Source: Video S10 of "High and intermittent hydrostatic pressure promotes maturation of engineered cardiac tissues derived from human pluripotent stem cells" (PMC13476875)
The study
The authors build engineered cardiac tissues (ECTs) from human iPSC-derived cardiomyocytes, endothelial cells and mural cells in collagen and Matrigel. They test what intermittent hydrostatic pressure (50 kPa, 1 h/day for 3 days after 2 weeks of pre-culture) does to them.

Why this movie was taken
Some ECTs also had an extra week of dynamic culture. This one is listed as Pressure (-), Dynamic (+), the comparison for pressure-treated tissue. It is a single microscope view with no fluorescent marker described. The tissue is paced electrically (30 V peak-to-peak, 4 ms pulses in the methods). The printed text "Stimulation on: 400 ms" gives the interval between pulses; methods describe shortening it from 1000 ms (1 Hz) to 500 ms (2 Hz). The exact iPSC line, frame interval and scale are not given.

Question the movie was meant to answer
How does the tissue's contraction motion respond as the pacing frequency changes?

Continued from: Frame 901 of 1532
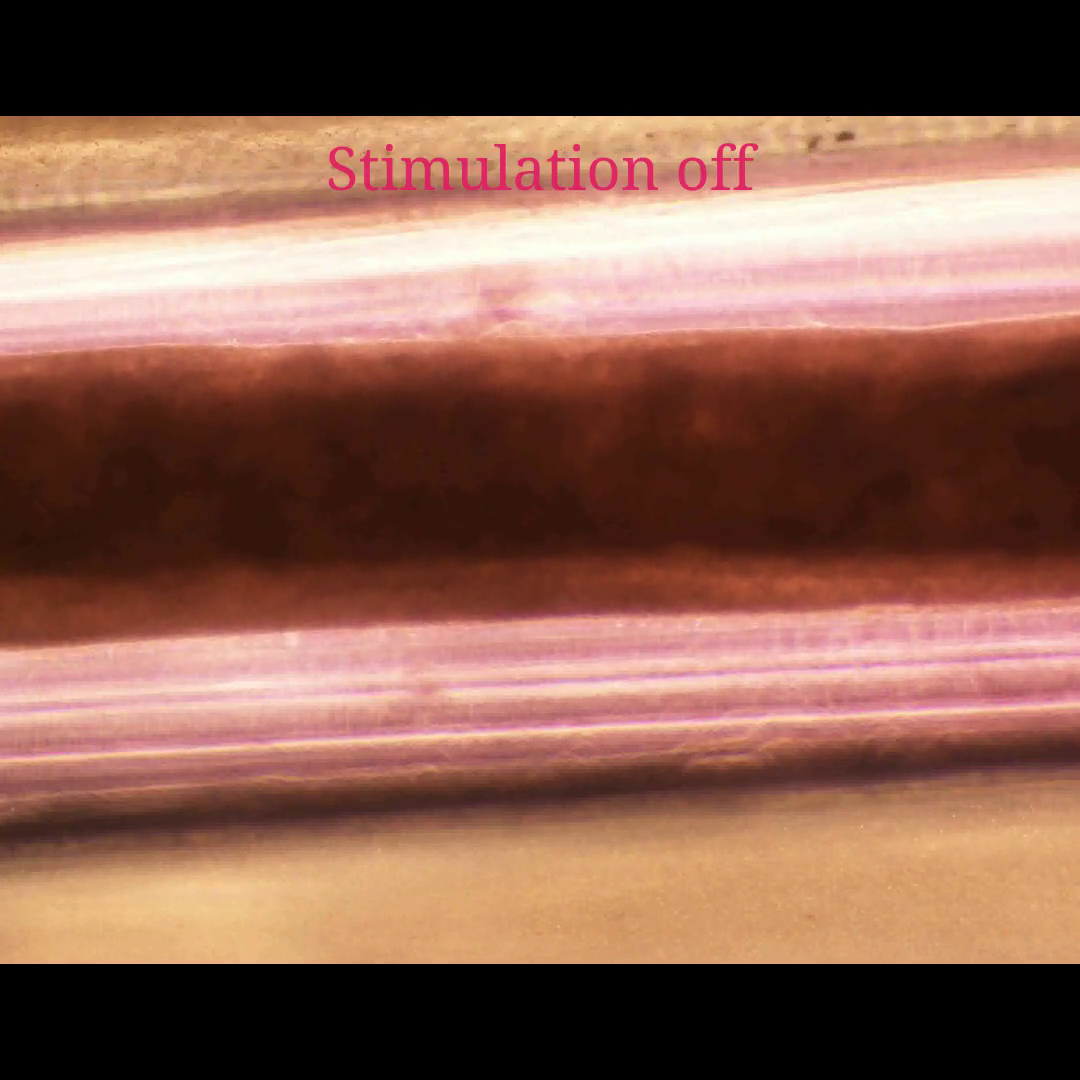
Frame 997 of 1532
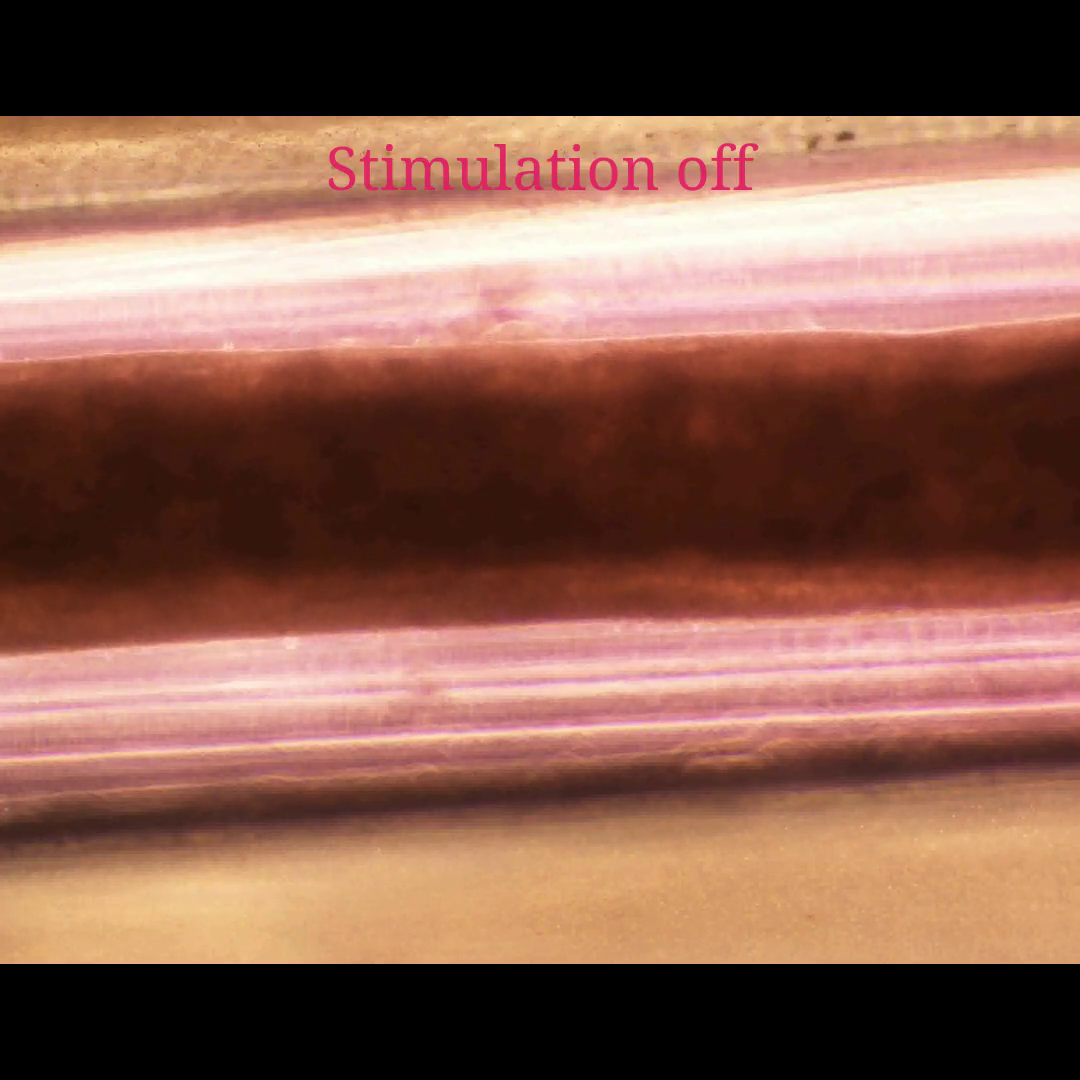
The cable passes through a long diastole and is now at the peak of another spontaneous beat. With "Stimulation off" throughout, the small remaining shift along the cable recovers by about frame 913, and both edges then lie still until about frame 985. The surface particles slide along the cable first, then both edges swing sideways to their farthest point at the current frame, while the holder stays fixed and the overall width hardly changes.

The direction and order of this movement match the spontaneous beats before pacing, not the odd beat that followed the 600 ms train, so the original pacemaking region has probably resumed control. Onset comes about 105 frames after that beat began, or about 3.5 s at 30 frames per second. This is somewhat longer than the interval before any pacing, with no beat in between.

The coupled cardiomyocytes therefore recover both excitability and full mechanical relaxation after 600 ms pacing, and the beat is as large as before. The likely sequence is calcium clearance, slow depolarisation to threshold, then shared excitation. A modest slowing of the pacemaker is possible, but intervals are too few to show it.

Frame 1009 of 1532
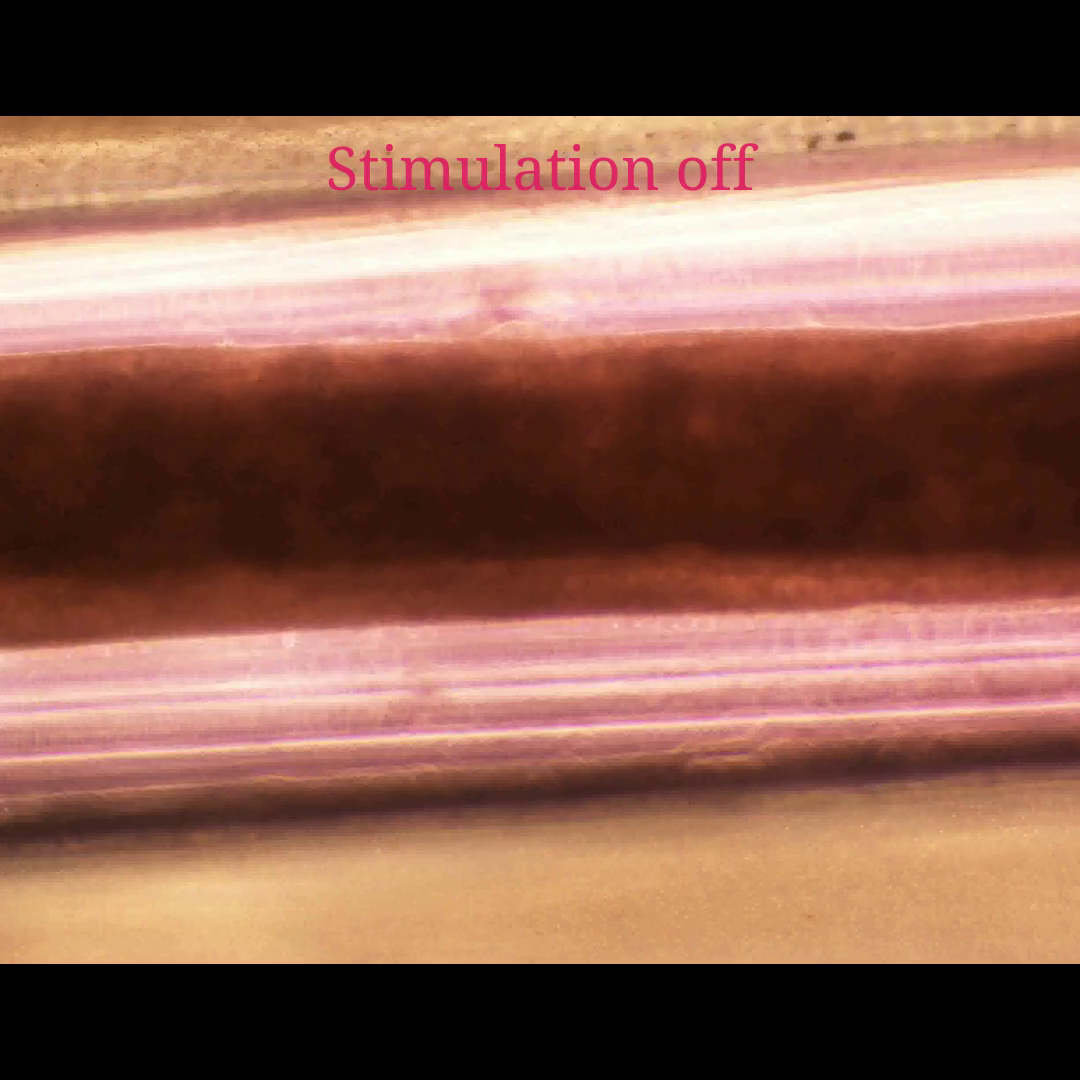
The cable relaxes from the spontaneous beat seen at the previous frame. Both edges leave the peak slowly for about three frames, swing back steeply with most of the return complete by about frame 1005, then approach rest more slowly, with roughly a tenth of the displacement left now. "Stimulation off" still shows, so pacing is an unlikely trigger.

Both edges move together while the holder stays fixed and overall width changes little. The surface particles slip back along the cable, pass slightly beyond their resting place and return almost to it, as after the first spontaneous beat. Calcium probably falls through SERCA and Na⁺/Ca²⁺ exchange, cross-bridges detach, and stretched matrix recoils; the slow tail is probably mostly passive recoil. From onset to this point the beat has taken about 20 frames, or two-thirds of a second. Any pacing interval shorter than that will start the next beat before this one is over.

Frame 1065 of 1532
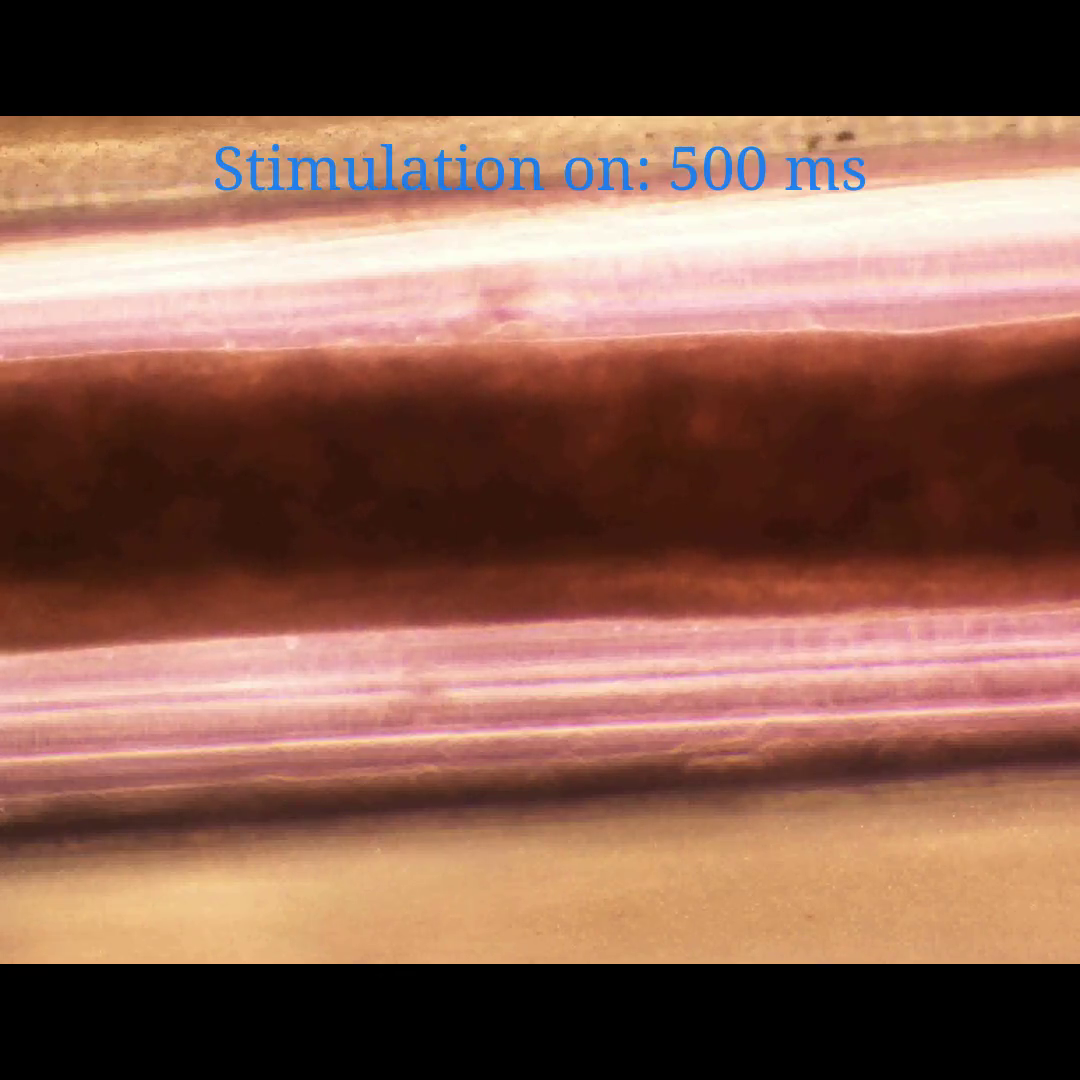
The cable completes its relaxation, rests, and then begins beating under 500 ms pacing. It reaches its resting position by about frame 1018 and stays still until 1030. A contraction then peaks near frame 1042, relaxes by about 1055, and is followed by a second one peaking near 1063, which the current frame catches just past its peak. The label changes to "Stimulation on: 500 ms" at about frame 1048, after the first of these had peaked.

The first contraction comes only 45 frames after the last spontaneous one, well ahead of the intrinsic interval. In the earlier 700 ms train, beats also started before the printed label, so a pulse is the likelier trigger. Surface particles first slide along the cable in the opposite direction from the spontaneous beats, which also points to a different starting place. The next contraction follows after about 21 frames, so the tissue has not yet settled into the 500 ms interval.

Two pulses per second leave less time than one whole mechanical beat needs. L-type channels must recover and SERCA and Na⁺/Ca²⁺ exchange must clear calcium within that time. Whether every pulse captures is not yet settled.

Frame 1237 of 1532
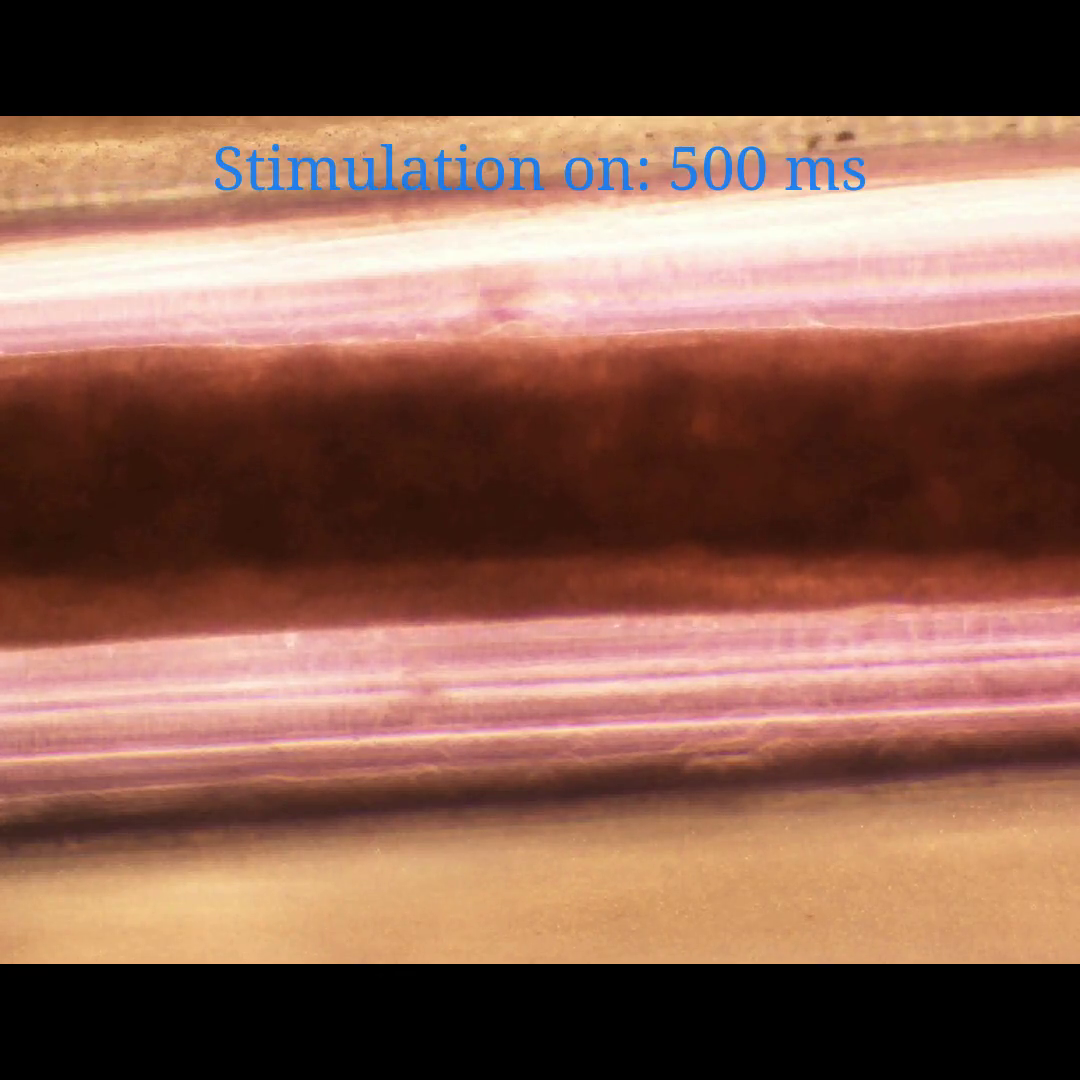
The cable follows 500 ms pacing one beat per pulse, but with smaller beats and incomplete relaxation. Both edges swing out and back about every 15 frames, 500 ms at 30 frames per second, from about frame 1063 to the last beat near 1228, with no skipped beat. Each swing is about two-thirds as large as at 700 ms. Peaks are a little lower, and the cable now returns only part of the way to rest before the next contraction.

The tissue therefore stays excitable at two beats per second, so refractoriness is not the limit here. Mechanical relaxation is: an unpaced beat needs roughly 20 frames, and successive twitches now overlap. Calcium clearance by SERCA and Na⁺/Ca²⁺ exchange probably cannot finish between pulses, leaving some tension in diastole, while shorter recovery of L-type channels and stores may trim each release. In other human stem-cell-derived cardiac tissues, a fall in force with faster pacing is a sign of immaturity [PMC6894319, PMC8120210]; edge travel here is only a stand-in for force.

By the current frame the edges have almost returned to rest although the label is unchanged, so the train has probably ended. That return argues against lasting contracture.

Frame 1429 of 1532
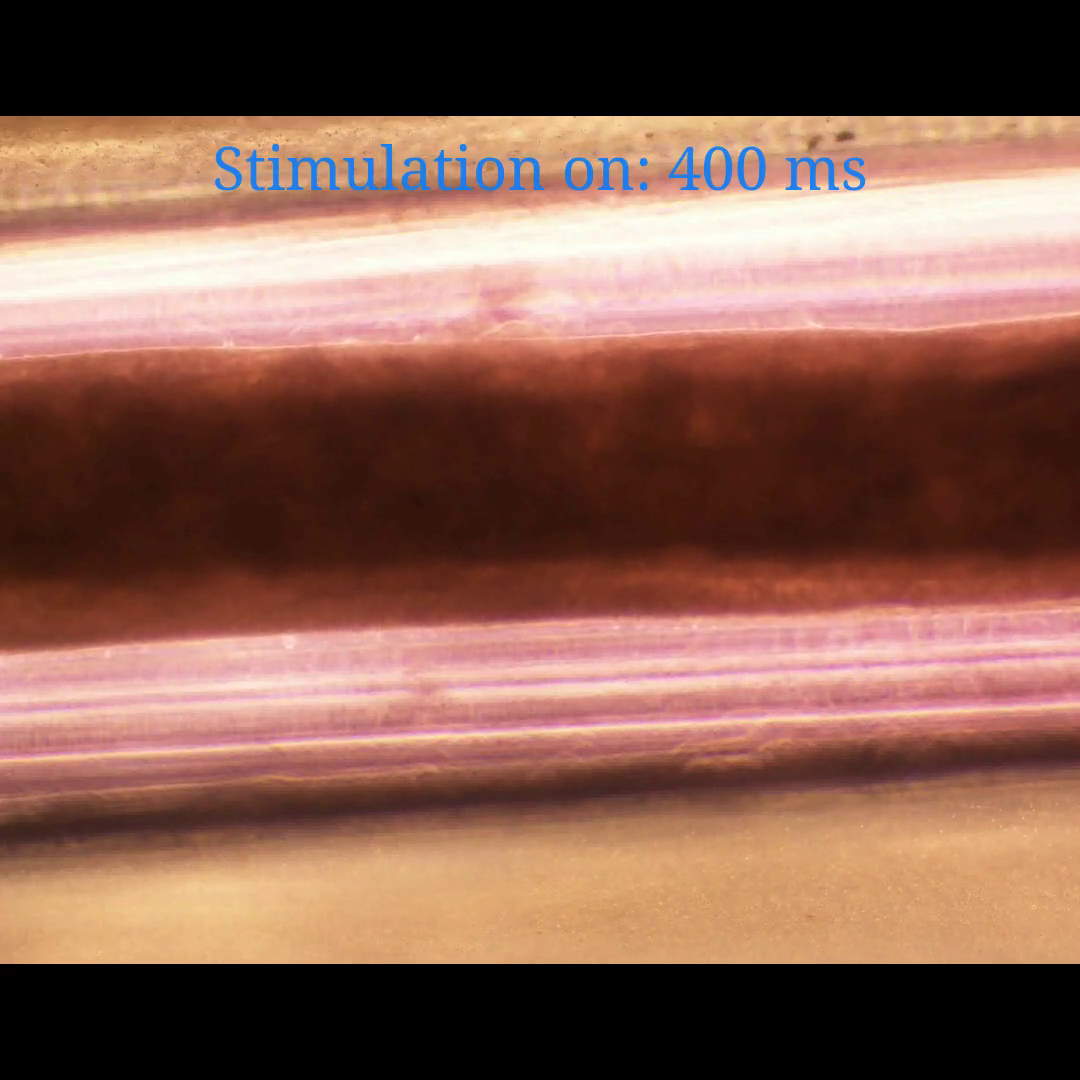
The cable rests after 500 ms pacing, beats once spontaneously, and then follows 400 ms pacing with small, overlapping contractions. It is fully back at rest by about frame 1250 and still until 1288, which rules out lasting contracture. The unpaced beat peaks near frame 1303; it rises more slowly and reaches about a quarter less than earlier spontaneous beats, though its lengthwise pull starts in the usual direction. Fewer recruited cells or incomplete recovery of calcium stores could explain that.

Contraction starts again at about frame 1336, with the 400 ms label from 1339. The first few beats are uneven, including one barely visible response near frame 1370, as if capture or calcium release is still adjusting. From about 1384 the cable beats every 12 frames, 400 ms at 30 frames per second, up to the current frame, where it is beginning another contraction. Excursions are well under half those at 700 ms, and between beats the cable stays about halfway out.

Relaxation is again the limit: a contraction lasts about 12 frames at half height, as long as the pulse interval, so each begins before the last has let go. Calcium clearance is probably too slow for this rate. The surface particles also slide along the cable with each beat much more than in the slower trains, which suggests less even activation along its length.

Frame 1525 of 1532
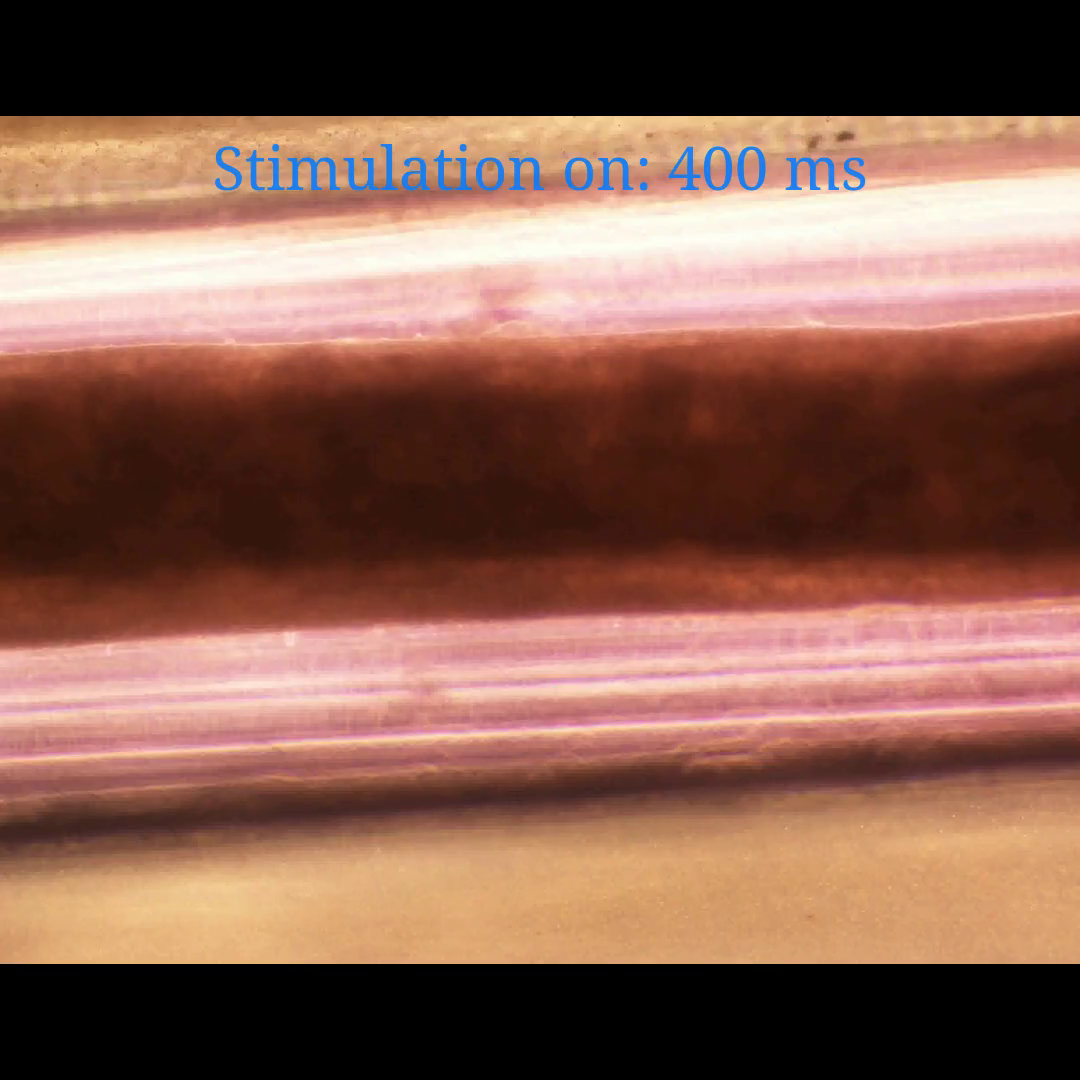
The cable keeps beating with each 400 ms pulse, then stops and relaxes completely. Both edges swing every 12 frames until a last beat near frame 1492. These beats are the smallest of the movie, a little over a third of the 700 ms excursion, and each starts from a position still displaced by about half of peak. Peak displacement slips slightly during the train while the partly relaxed level stays put, so contraction weakens a little without diastolic tension building further. The lengthwise slide with each beat persists.

Capture is therefore kept at 2.5 beats per second, and the tissue pays for it with partly fused, shallow contractions. Slow calcium clearance and incomplete recovery of calcium release could both contribute.

The edges then return to the original resting position by about frame 1504 and lie still to the current frame, although the label still reads 400 ms. At 30 frames per second that quiet time would hold at least one or two pulses. Earlier paced rhythms also ended before their label changed, so the pulses have probably stopped; a sudden loss of capture is less likely. The prompt, full relaxation shows that the tension held during pacing was reversible.

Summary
The cable couples human iPSC-derived cardiomyocytes through a compacted matrix. Each contraction carries the filmed segment sideways and briefly along its length, with little change in overall width, while the holder stays fixed. Before pacing it beats spontaneously, with peaks near frames 43 and 124. It then follows four trains of pulses labelled 700, 600, 500 and 400 ms, beating every 21, 18, 15 and 12 frames. These match the labelled intervals at 30 frames per second, so the movie runs at about real time. Paced rhythms begin and end up to about a second before the labels change. Between trains the cable returns to rest and beats by itself (near 484, 997 and 1303). Two events stand apart: a double contraction with a partly contracted hold (about 520–583), and one large beat just after the 600 ms train (892). The cable ends at its original resting position, intact and without contracture.

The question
Once each rhythm has settled, the tissue answers each pulse with one beat at every interval shown, but its motion shrinks as pacing quickens. Taking the 700 ms excursion as 100% (frames 193–385), it falls to about 87% at 600 ms (592–862), 64% at 500 ms (1081–1228) and 37% at 400 ms (1384–1492). Peaks fall modestly, and the cable relaxes less between beats: at 700 ms it returns nearly to rest, while at 400 ms it stays about halfway out. An unpaced beat needs roughly 0.6–0.7 s to contract and largely relax, so shorter intervals make twitches overlap. The movie does not report calcium; slow clearance and weaker release are both plausible. Full return to rest after every train (by about 397, 871, 1250 and 1504) shows that the retained tension is reversible. A negative response like this is known in other human stem-cell-derived cardiac tissues that are relatively immature [PMC6894319, PMC8120210], whereas healthy human myocardium normally gains force [PMC7083140]. Edge motion is not force. In the movie listed as its pressure-treated pair, excursion stays within about 10% of its 700 ms value down to 400 ms; that fits this being the untreated tissue, but it is one tissue of each kind.

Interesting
1. Relaxation, not capture, limits the tissue: it follows 400 ms pulses but with overlapping twitches. I am confident in the motion and less sure of the cause. Simultaneous calcium and force recording while SERCA activity is changed would separate slow calcium removal from slow cross-bridge detachment or matrix recoil.

2. Beats differ in how the segment moves along the cable. Spontaneous beats (31–46, 112–133, 475–490, 988–1003, 1291–1309) slide it one way before the sideways peak. Beats at 529, 892, 1042 and 1345 slide it the other way first. Paced beats at 700–500 ms hardly slide it, and 400 ms beats slide it clearly. The starting site and spread of excitation may differ. I am fairly confident in the pattern, not in the cause. Whole-cable voltage mapping would test it.

3. The double contraction and hold (520–583) occur under "Stimulation off". Rapid pulses while the stimulator was reset, or spontaneous triggered activity, could explain them. My confidence in either is low. A recorded pulse trace alongside voltage imaging would decide.

